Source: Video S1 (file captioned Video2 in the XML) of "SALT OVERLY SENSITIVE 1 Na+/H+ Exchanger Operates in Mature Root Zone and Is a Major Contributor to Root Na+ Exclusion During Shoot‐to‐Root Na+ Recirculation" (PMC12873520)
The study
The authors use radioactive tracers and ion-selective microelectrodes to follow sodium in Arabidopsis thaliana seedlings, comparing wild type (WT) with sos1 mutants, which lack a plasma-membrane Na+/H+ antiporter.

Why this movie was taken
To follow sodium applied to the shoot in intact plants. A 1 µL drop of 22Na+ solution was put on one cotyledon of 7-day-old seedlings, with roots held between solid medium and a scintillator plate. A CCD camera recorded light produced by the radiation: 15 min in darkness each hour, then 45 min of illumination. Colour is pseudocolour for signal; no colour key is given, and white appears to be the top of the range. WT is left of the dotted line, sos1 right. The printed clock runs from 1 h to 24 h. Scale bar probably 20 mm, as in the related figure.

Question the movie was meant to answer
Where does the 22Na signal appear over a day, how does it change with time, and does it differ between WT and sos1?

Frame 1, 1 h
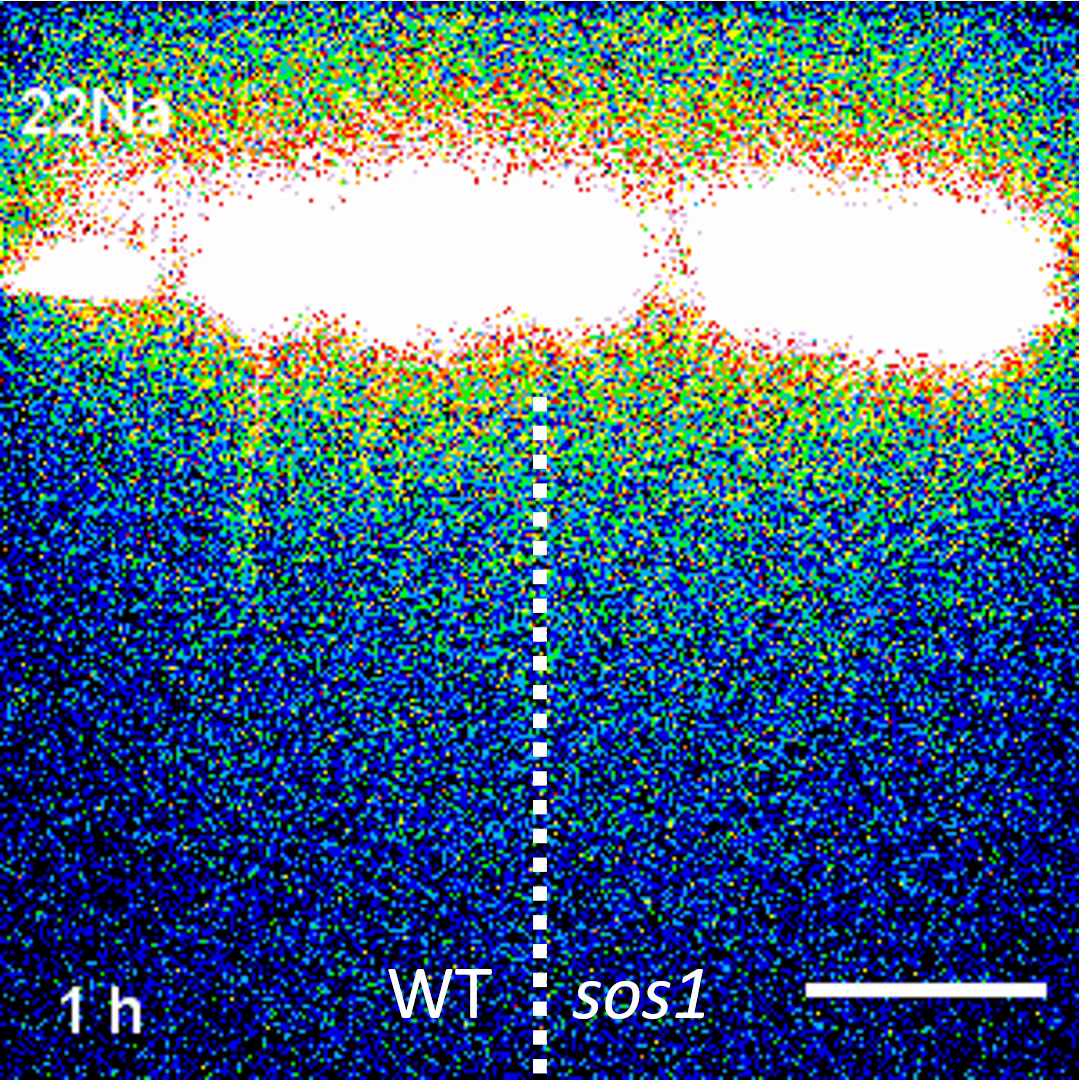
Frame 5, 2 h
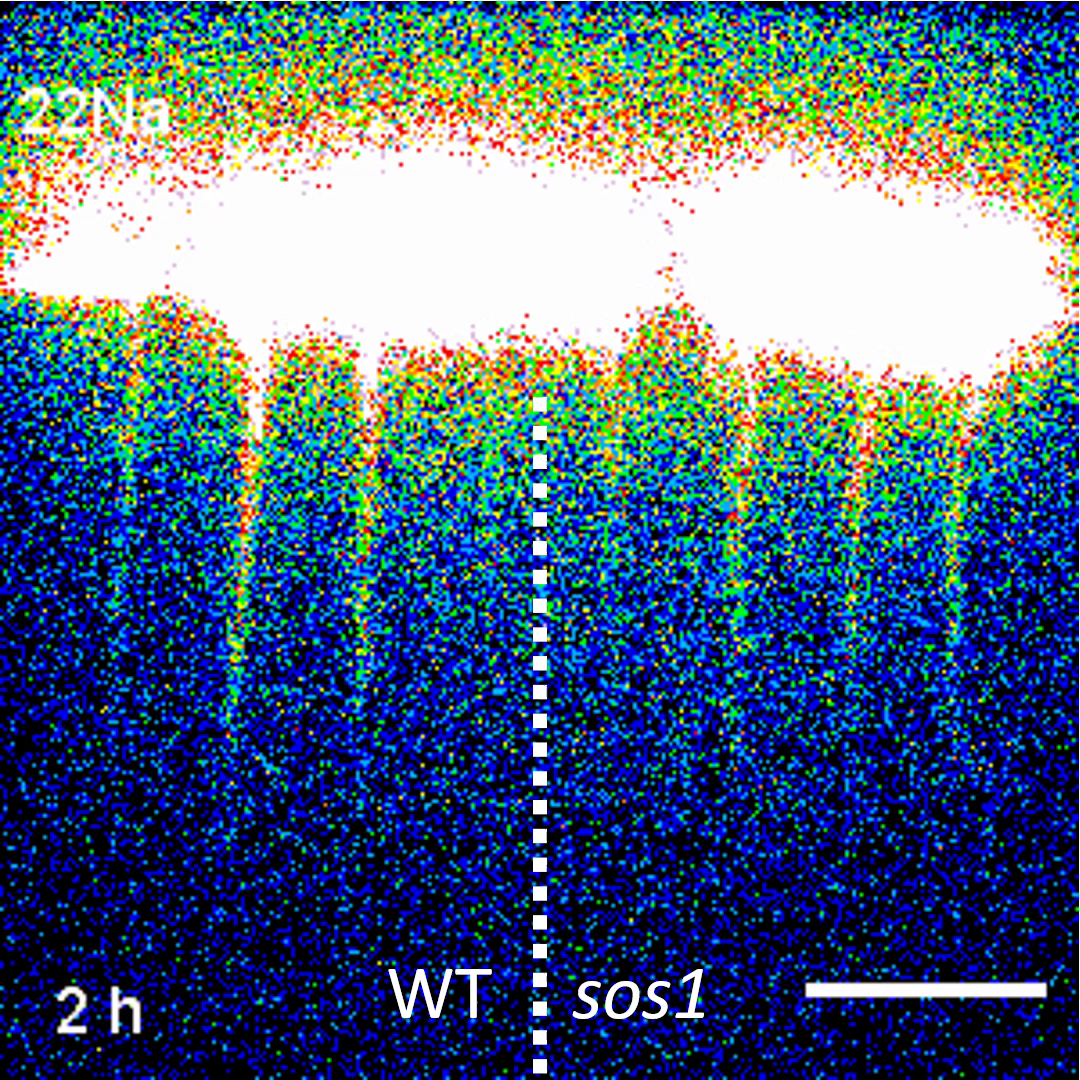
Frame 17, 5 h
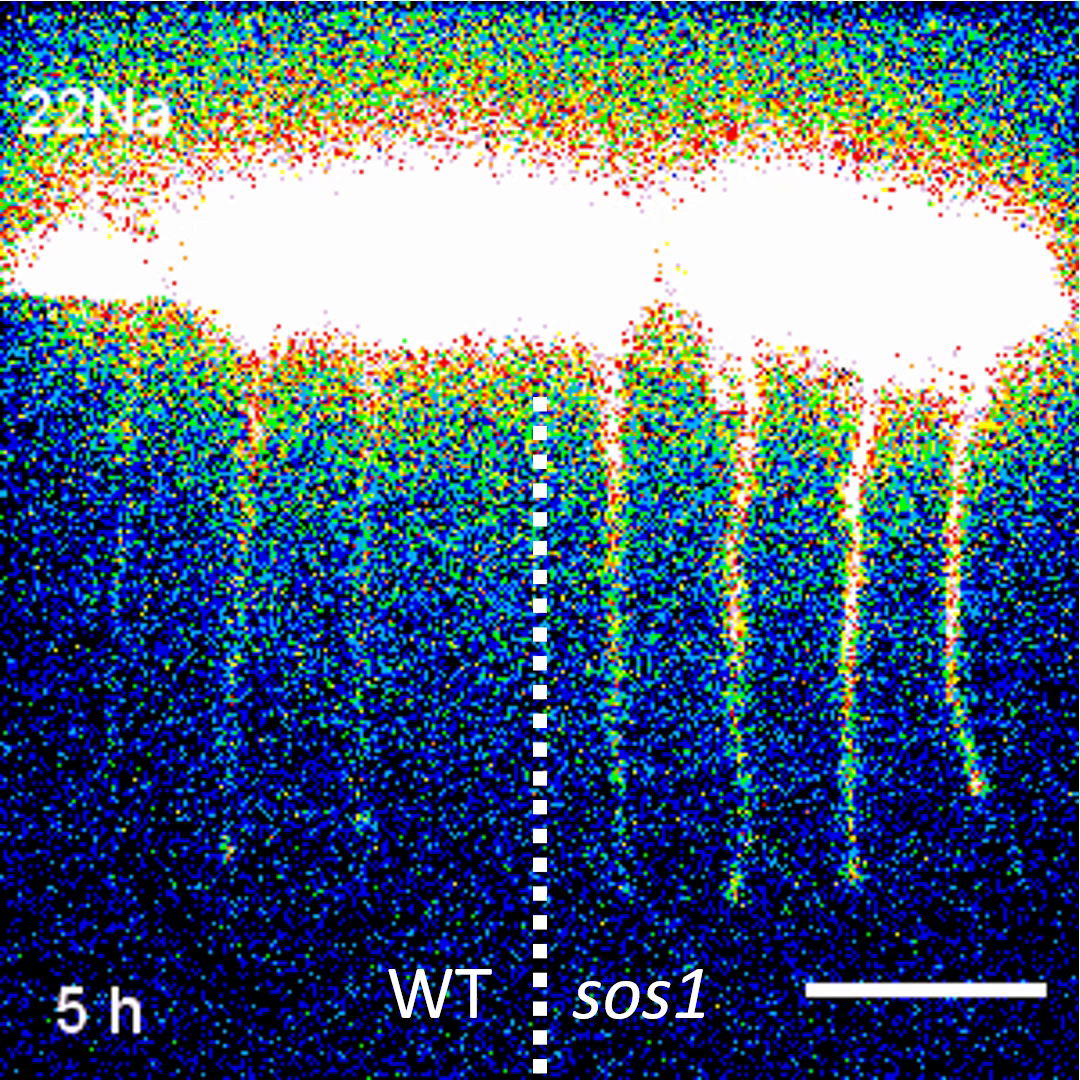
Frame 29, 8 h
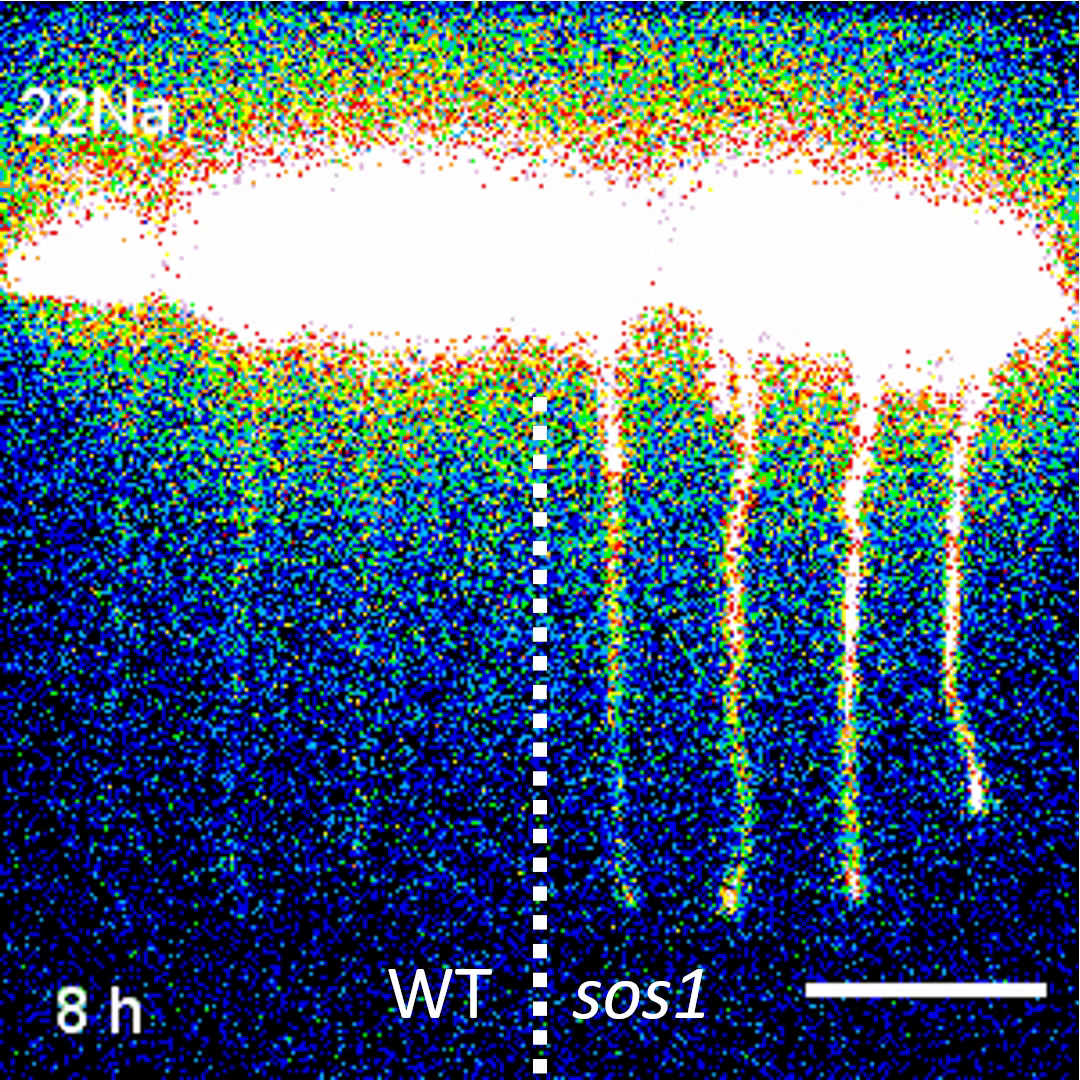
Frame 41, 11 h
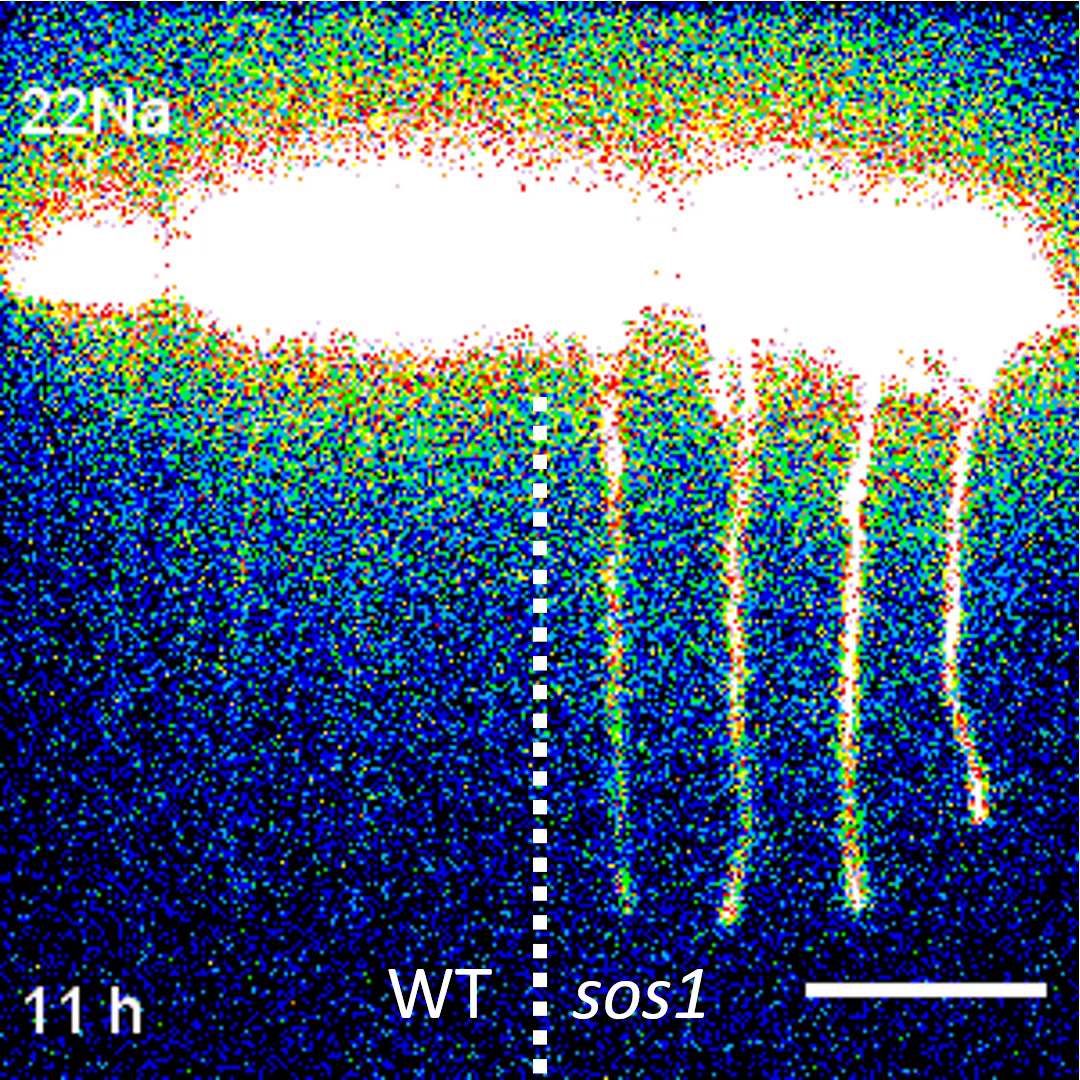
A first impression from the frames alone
WT and sos1 roots load alike for about 2-3 h, then only WT starts to lose sodium, as if WT removal switches on with a delay. Seen: at 2 h WT roots carry at least as much tracer as sos1 roots. WT then falls to about a third of its peak by 8 h, while sos1 keeps gaining until about 11 h. Inference: if shoot supply is similar in both genotypes, the rise in sos1 approximates the input that WT roots also receive. A fixed removal capacity under rising or steady input should give a lower plateau, not a peak followed by a fall. An overshoot suggests that SOS1-dependent removal increases after sodium arrives, with a lag of roughly 2 h. Known from other work: SOS1 is activated through a Ca2+-linked kinase pathway (SOS3/SOS2), so a delay is plausible, although that activation can be fast. The alternative is that supply falls only in WT, which would make SOS1 matter in the shoot or phloem as well.

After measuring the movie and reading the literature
Sodium overshoot does not prove a delayed pump
Two of four normal roots fill with shoot-fed sodium and then empty while all four pump-mutant roots keep filling, but because nobody measured how much sodium reached each normal root, this movie cannot tell a pump that starts late from a limited burst of sodium meeting a pump that works all along.

Tests this claim needs but lacks: sodium supply to each wild-type root, repeated pulses to one root, and sos2/sos3 or pretreated plants. None can be done with these movies, so the delay can be neither shown nor excluded.

What is seen. In the main movie, 2 of 4 WT roots rise to a peak at 2-3 h and fall to 0.35 and 0.27 of it by 8 h; one is faint and one is not detected. All 4 sos1 roots keep gaining. Loading is alike on average at 2 h but not root by root. In the second movie, 7 of 7 roots given 22Na, taken to be WT, lose it (0.02-0.17 of peak left), whereas 7 of 7 potassium and 8 of 8 caesium roots keep 0.83-0.98.

What was inferred. The delay argument assumes steady or rising supply. Whole-root sos1 gain instead slows after 3 h, even in track edges that are not clipped, though distal segments gain until 12-14 h. Under waning supply, a pump of constant strength overshoots by itself.

The fits cut both ways. If supply per WT root is left free, constant and delayed removal fit almost equally, and constant leads on parsimony in 10 of 12 fits. If WT supply is forced to equal sos1 gain, delayed removal leads in 10 of 12, with onset near 2-2.75 h. Constant removal then survives only if the two bright WT roots received roughly 2-5 times the sos1 supply. Peaks in the second movie differ about 16-fold between roots, so this is possible but unmeasured. My earlier fits had not converged and are withdrawn.

The second movie speaks against a shared clock: 0 of 7 roots peak 2-3 h after first signal; the times are 1 to 11 h. One root with low tracer for ten hours still received a large burst at 12-13 h and lost two thirds in an hour; another held a plateau from 2 to 10 h. These roots say nothing direct about SOS1, since no sos1 panel is there.

The source paper already reports WT loss and sos1 retention. Its supplementary time course of root sodium could not be viewed. Its electrodes show WT efflux growing from the first hour to 6 h, which fits gradual activation or a pump following rising sodium under a larger dose.

Verdict: observation partly confirmed. Limited burst with working removal about 60%, delayed or growing removal about 30%. The overshoot alone does not show a delay.

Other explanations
Removal switches on or strengthens after sodium arrives (about 30%). For: the equal-supply fits above, onset 2-2.75 h in 10 of 12; similar average loading at 2 h; efflux read off Fig. 2b goes from about -10 (0 h) to -16 (1 h), -26 (2 h), -45 (4 h) and -102 nmol m-2 s-1 (6 h). Against: that is a ramp from the first hour, not a silent 2 h, and could track rising root Na+ under a larger dose (5 µL of 5 mM vs 1 µL of 0.5 mM); 0 of 7 Video1 roots show a 2-3 h rise; r5 still overshot after 10 h of tracer, although that early level was low and may not activate anything.

Supply stops only in WT, for a genotype reason (about 7%). WT supply unmeasured; Fig. 3 gives fractions, not totals. The authors infer SOS1 is not required for phloem loading.

Xylem return to the shoot as main loss (about 3%). Against: 95% of transported Na+ was in the gels in WT at 12 h, 68% mature-root and 27% tip. Video1 root-zone total stays at 0.23-0.27 from 7 to 24 h while tracks fade and background between roots rises; cotyledon glare limits this. The main movie did not show it: no clear halo growth and a flat to slightly falling WT region.

Display artefact: rejected as main cause; WT falls and sos1 rises in the same images, and 42K and 137Cs do not fall.

Liquid running down the root: not excluded for single Video1 bursts.

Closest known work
Nearest: PMC12873520 (source, opened): same movie, same WT loss and sos1 retention, plus WT efflux growing over 6-12 h. Left as new: only the question of a delay, which is not settled, and the asynchronous bursts of single WT roots in Video1.
PMC4781850 (Hamam 2016, passages opened): 24Na efflux from distal and bulk roots of WT and sos1 Arabidopsis, root-loaded and salinised, steady state; no onset after shoot delivery, and it favours the distal root.
PMC10372031 (passages opened): SOS1 has basal activity at rest and is activated by phosphorylation; allows both readings.
PMC7242078 (passages opened): kinase activation of SOS1; leaf fluxes after 24 h at 100 mM NaCl, no lag.
PMC6759596: opened only for a term search, no match.
PMC6267115 (passages opened): imaging method, lists 22Na.
Nagata 2023, cited by the source, was not found by search.

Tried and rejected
My first kinetic fits are withdrawn as a model comparison: several switch fits ended with larger errors than the constant model nested in them, and one used a -9.7 h shift, so the optimiser had not converged. The grid search (shift limited to -1.5 to 0.75 h) replaces them and is less favourable to my reading. Its input curves also inherit clipping and an assumed sos1 leak of 0 or 0.03 per h; full-track fits with no leak are poor for both models. Treating 94 frames as 94 times: rejected. Possible fourth WT root: no signal above null, biased negative beside the dotted line. Halo around WT roots in the main movie: not found. Docx figures: not viewable. sos2/sos3, pretreatment and separate shoot/root/medium counts: cannot be run here.

